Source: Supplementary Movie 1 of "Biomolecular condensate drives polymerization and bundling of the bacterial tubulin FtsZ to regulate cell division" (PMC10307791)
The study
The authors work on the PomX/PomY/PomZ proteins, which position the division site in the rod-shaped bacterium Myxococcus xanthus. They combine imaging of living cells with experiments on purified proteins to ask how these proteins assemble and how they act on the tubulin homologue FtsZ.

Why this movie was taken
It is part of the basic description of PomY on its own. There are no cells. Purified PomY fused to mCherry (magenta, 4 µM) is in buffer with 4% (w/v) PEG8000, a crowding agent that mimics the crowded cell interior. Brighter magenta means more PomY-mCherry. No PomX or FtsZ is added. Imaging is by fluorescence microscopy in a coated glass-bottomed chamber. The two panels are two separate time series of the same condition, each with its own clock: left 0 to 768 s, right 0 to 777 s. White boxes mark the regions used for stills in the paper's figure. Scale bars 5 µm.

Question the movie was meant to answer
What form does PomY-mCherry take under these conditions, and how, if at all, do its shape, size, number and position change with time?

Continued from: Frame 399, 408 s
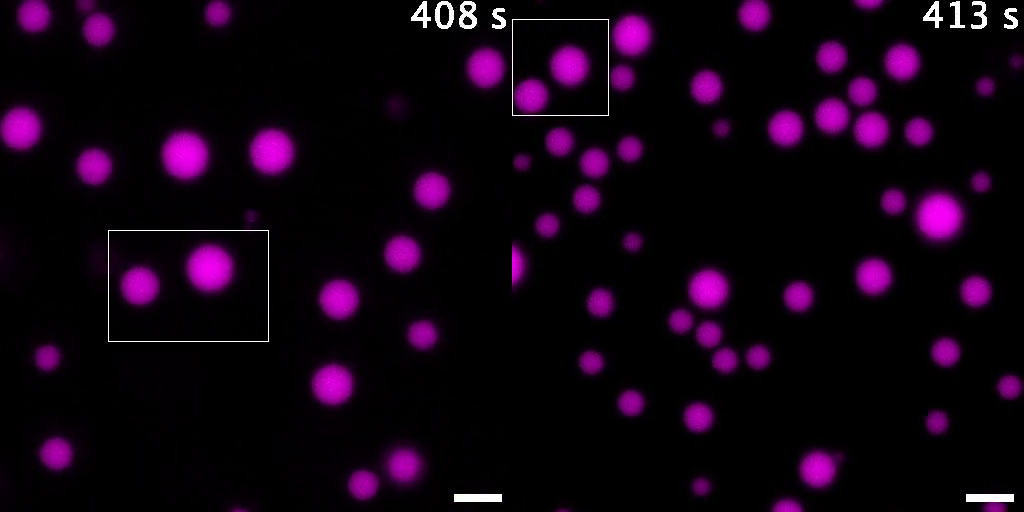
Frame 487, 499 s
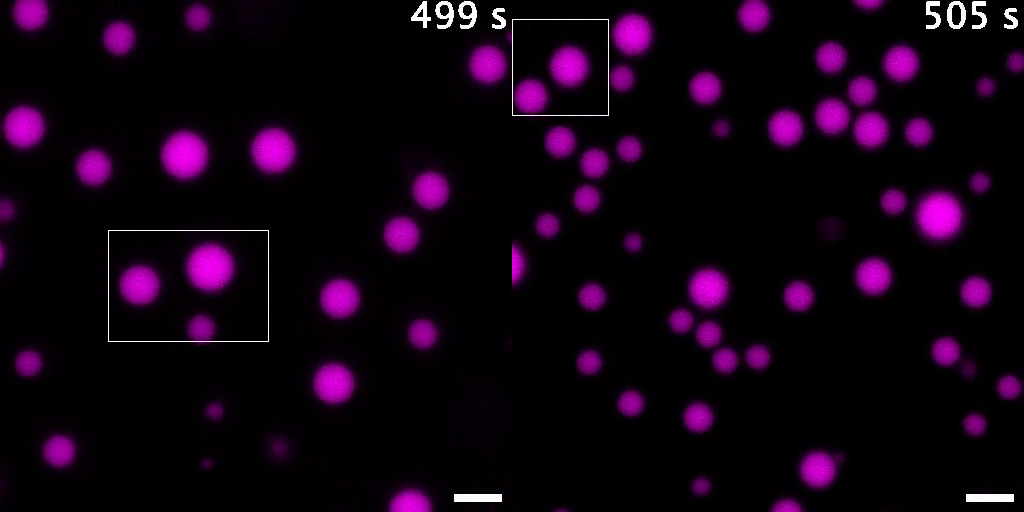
The PomY-mCherry droplets remain fluid after more than seven minutes, and floating ones still supply new partners. At the lower right of the left series, the large droplet that was settling at 408 s is sharp by 439 s and approaches its smaller neighbour. They join at about 462 s, are a single oval at 467 s and round by about 473 s, so a body over 4 µm wide still reshapes within about 10 s. At that field's upper left corner, a blurred neighbour joins a droplet at 437 s and the product is round by about 446 s. In the left box, the leftmost body takes up a droplet descending at its upper left side: it is a bulge at 431 s and gone by 439 s. Another sinks into that box from about 468 s and is in focus by 499 s, roughly 2.8 µm wide and still separate.

Most of the right series holds its position. Even droplets under a micrometre apart stay put, as expected if they adhere to the glass. Fusion still occurs when something floats down: a blurred droplet lands on one below the box and joins it at about 465 s, and the body is round again by 471 s. Tiny droplets persist beside large ones without visibly shrinking, so transfer of PomY through the buffer (Ostwald ripening) must be slow at best.

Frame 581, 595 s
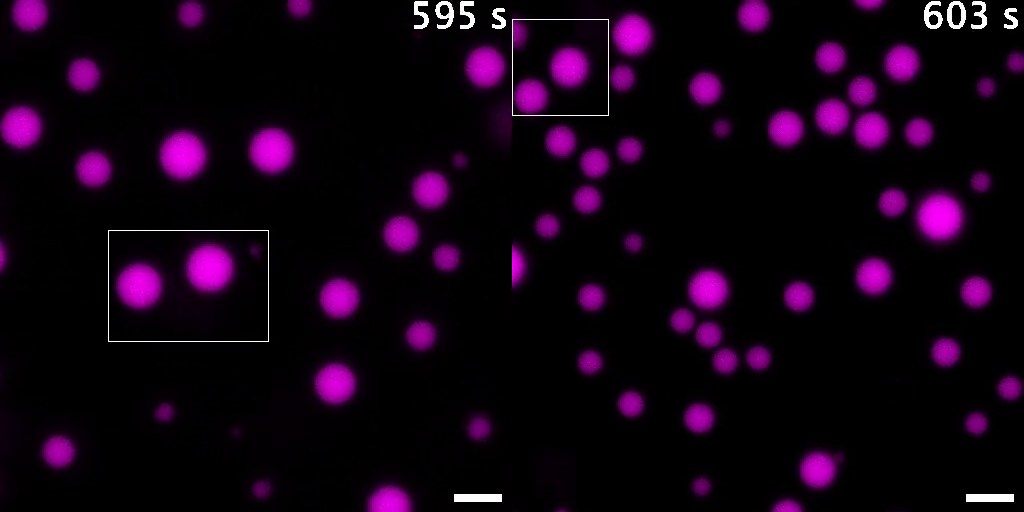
The PomY-mCherry droplets are still fluid at nearly ten minutes. In the left series' box, the small droplet that had settled there lifts slightly out of focus, drifts toward the leftmost body and hovers beside it at 562 s. The two join at about 570 s, are an oval at 575 s and round by about 581 s, so rounding takes roughly 10 s. The body's width rises from about 4.1 to 4.6 µm, roughly what adding a partner of 2.5–2.9 µm predicts. Near the upper right of the left series, a large droplet takes up a small one in the same way: they touch at about 515 s and the product is nearly round by 524 s.

Floating material still feeds the layer: two blurred droplets on the right side of the left series sharpen by 546 and 579 s. The first then drifts close to the settled pair without merging.

Most right-series droplets stay essentially fixed, but one fusion is clear. A droplet drifting in and out of focus beside the small neighbour of the largest body touches it at about 594 s, forms an oval with it at 596 s, and the product is nearly round by 600 s. A tiny droplet passes through focus and another enters at the box's edge. The tiny body beside the large lower droplet persists, so PomY transfer through the buffer remains undetectable.

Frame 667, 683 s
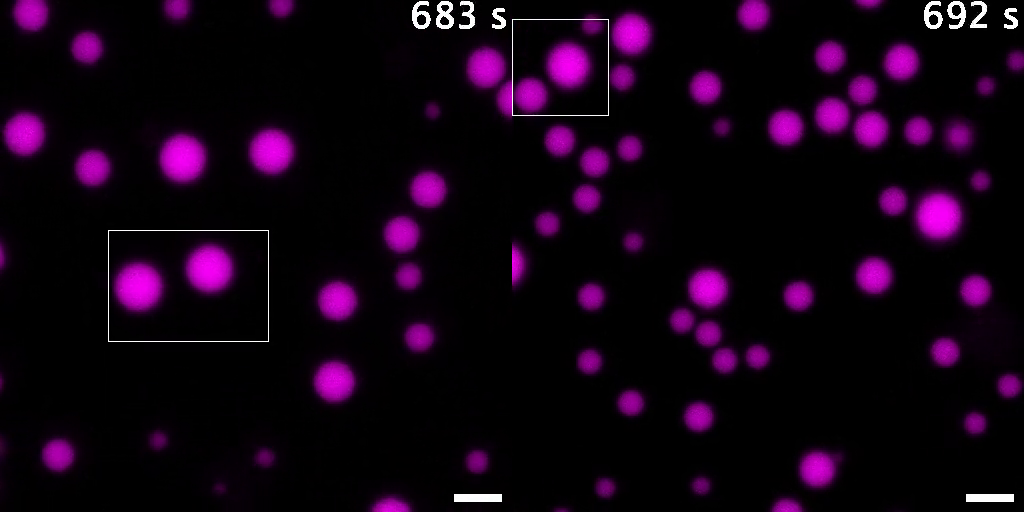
The PomY-mCherry droplets are still liquid after more than eleven minutes, with a mobile droplet fusing into a settled one in each box. In the left series' box, a blurred droplet sinks between the two large bodies from 610 s, lies against the left one at 624 s and is gone by 640 s. The left body has widened from about 4.6 to 5.0 µm and is round, so the droplet was most likely absorbed. In the right series' box, a droplet that drifted in from the edge is caught merging with the central body at 678 s as a lopsided bulge. By 692 s the product is round, about 4.4 µm across against 3.9 µm before, close to the pooled volume. PomY contacts thus still rearrange within about 14 s or less.

Outside the boxes, most right-series droplets stay fixed. In the left series, a small droplet drifts to within a micrometre of the settled pair without merging, and a large one sharpens at the right edge by 669 s. Unmerged droplets keep their size.

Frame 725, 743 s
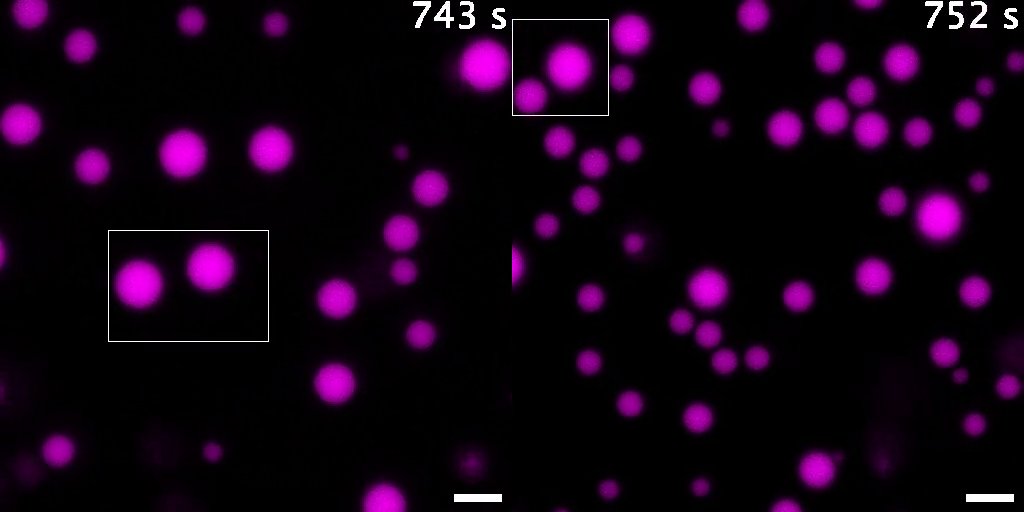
Nearly 12 minutes in, the PomY-mCherry droplets still behave as liquid, and two of the larger ones have now fused. Near the upper right of the left series, the large droplet that had come into focus at the edge reaches its neighbour by about 692 s. They are joined by 694 s, form one broad oval at 702 s and are round by about 710 s, so PomY contacts rearrange across a large body within about 16 s. The product is about 5 µm wide against 4 µm before, implying a similar-sized partner, although the field edge cut that partner off.

A smaller fusion is also resolved. In the right series' box, a small droplet touches the central body at about 709 s, is a rounded bulge at 713 s and has been smoothed away by about 721 s. At the left series' lower left, two tiny droplets lie close together, but they do not merge: one blurs steadily from about 720 s and stays visible as a faint, defocused body, while the other keeps its size. It has probably floated upward.

A blurred right-series droplet sharpens by 723 s, so settling continues. The left-boxed pair stays separate and unmerged droplets keep their size, so growth still needs contact.

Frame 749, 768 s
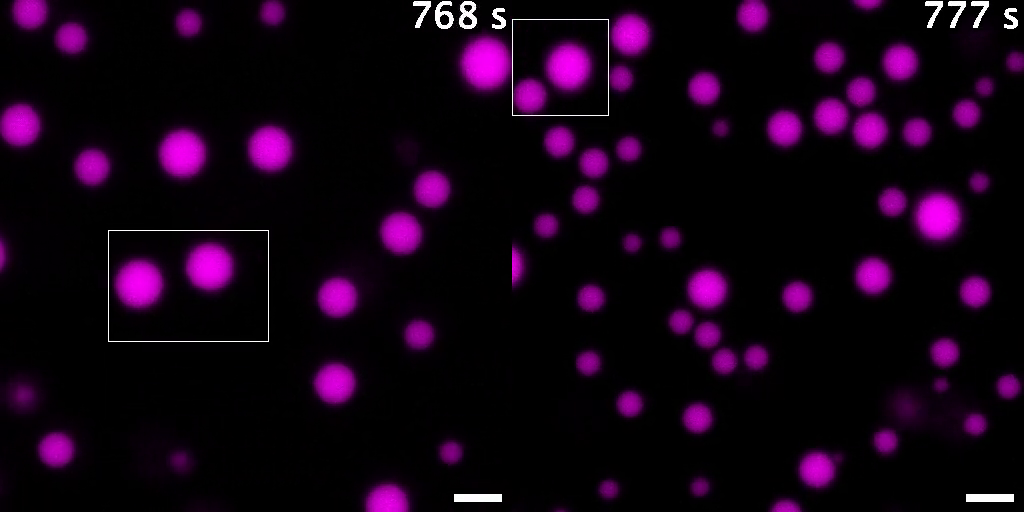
The PomY-mCherry droplets remain liquid almost 13 minutes in. Right of the left series' box, droplets about 3.7 and 2.8 µm wide close in, are joined with a neck at 755 s, form an oval at 759 s and are round by 768 s, about 4.2 µm across as pooled volumes predict. A similar-sized pair rounded within 6 s near 220 s; this one takes about 9–13 s, hinting that PomY contacts may rearrange somewhat more slowly with age. Drag from the glass or incomplete contact at 755 s could also explain the delay. At lower left, a droplet sinks beside another, bulges from it at 751 s and is absorbed by 755 s.

In the right series, a droplet settles beside a tiny one by 757 s, then drifts away unmerged, and another sharpens at lower right by 769 s. Unmerged droplets still keep their size. Without PomX or FtsZ, crowded PomY thus forms fluid droplets that, as far as these series show, grow by collision and fusion, with no detectable transfer through the buffer.

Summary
Purified PomY-mCherry, crowded by PEG and without PomX or FtsZ, gathers into dense droplets through contacts between PomY molecules. Round bodies about 1–5 µm wide are already present at 0 s in both series, so their formation was not recorded. PomY contacts rearrange quickly enough for surface tension to reshape the droplets: early partners merge and round up within about 4 s (47–53 s and 69–75 s, left series), later and mostly larger ones within about 8–16 s, and fusion continues to the end (755–768 s). Products have roughly the pooled volume of their partners. In the left box, four bodies at 0 s become two by 768 s, after mergers near 50 and 305 s; droplets settling from above are also absorbed there near 431, 570 and 626 s. Most right-series droplets stay in place, probably weakly stuck to the glass, but still fuse when mobile droplets reach them (260–266 s, 465 s, 594 s and 673–686 s). Settling also brings new droplets into view. Isolated droplets keep their width to within about 2%, so growth appears to come from collision.

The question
PomY-mCherry forms round, liquid-like droplets that fuse, relax to spheres and enlarge. Fusion is clearest in the left box at 47–53 s and 301–316 s, and in the right box at 262–278 s. Droplets that do not merge keep their size and shape throughout. Position changes by Brownian motion, mainly for the free droplets of the left series; about half the left-series droplets and nearly all right-series ones hardly move. Each fusion lowers the number, but settling adds droplets to the imaged plane and others lift out of focus, so counts in view do not measure total number. The movie answers the question clearly for form, fusion and movement, and partly for number and long-term size. It does not show how droplets form, molecular exchange, or whether PomY needs PEG.

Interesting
First, a tiny droplet beside the large lower one in the right series persists from 0 to 777 s without visible shrinkage or fusion. PomY may transfer very slowly through the buffer, perhaps because little is dissolved. I am fairly confident of its persistence, less of the cause. Photobleaching one droplet and measuring recovery, plus the dilute PomY concentration, would test this.

Second, rounding may slow with age. Scaled to droplet width, shape relaxation takes about 0.6–0.8 s per µm in four fusions before 270 s and about 0.8–1.2 s per µm in eight later ones. In a simple viscous liquid this ratio reflects viscosity over interfacial tension (PMC8514506), so PomY contacts may strengthen. Confidence is low to moderate: there are few events, the ranges touch, and drag from the glass, unequal partners or incomplete first contact could contribute. Rapid imaging of fusions at set ages, ideally in optical traps, would test it.

Third, right-series droplets stay put (median shift about 0.05 µm in 16 s) while many left-series ones wander (median about 0.4 µm, some 2–3 µm), although conditions match. PomY may wet or bind the glass, with coating differences between chambers. Confidence is moderate. Side-view imaging of contact angles on different coatings would show whether PomY adheres, relevant to how it condenses on the PomX scaffold in cells (PMC11725790).

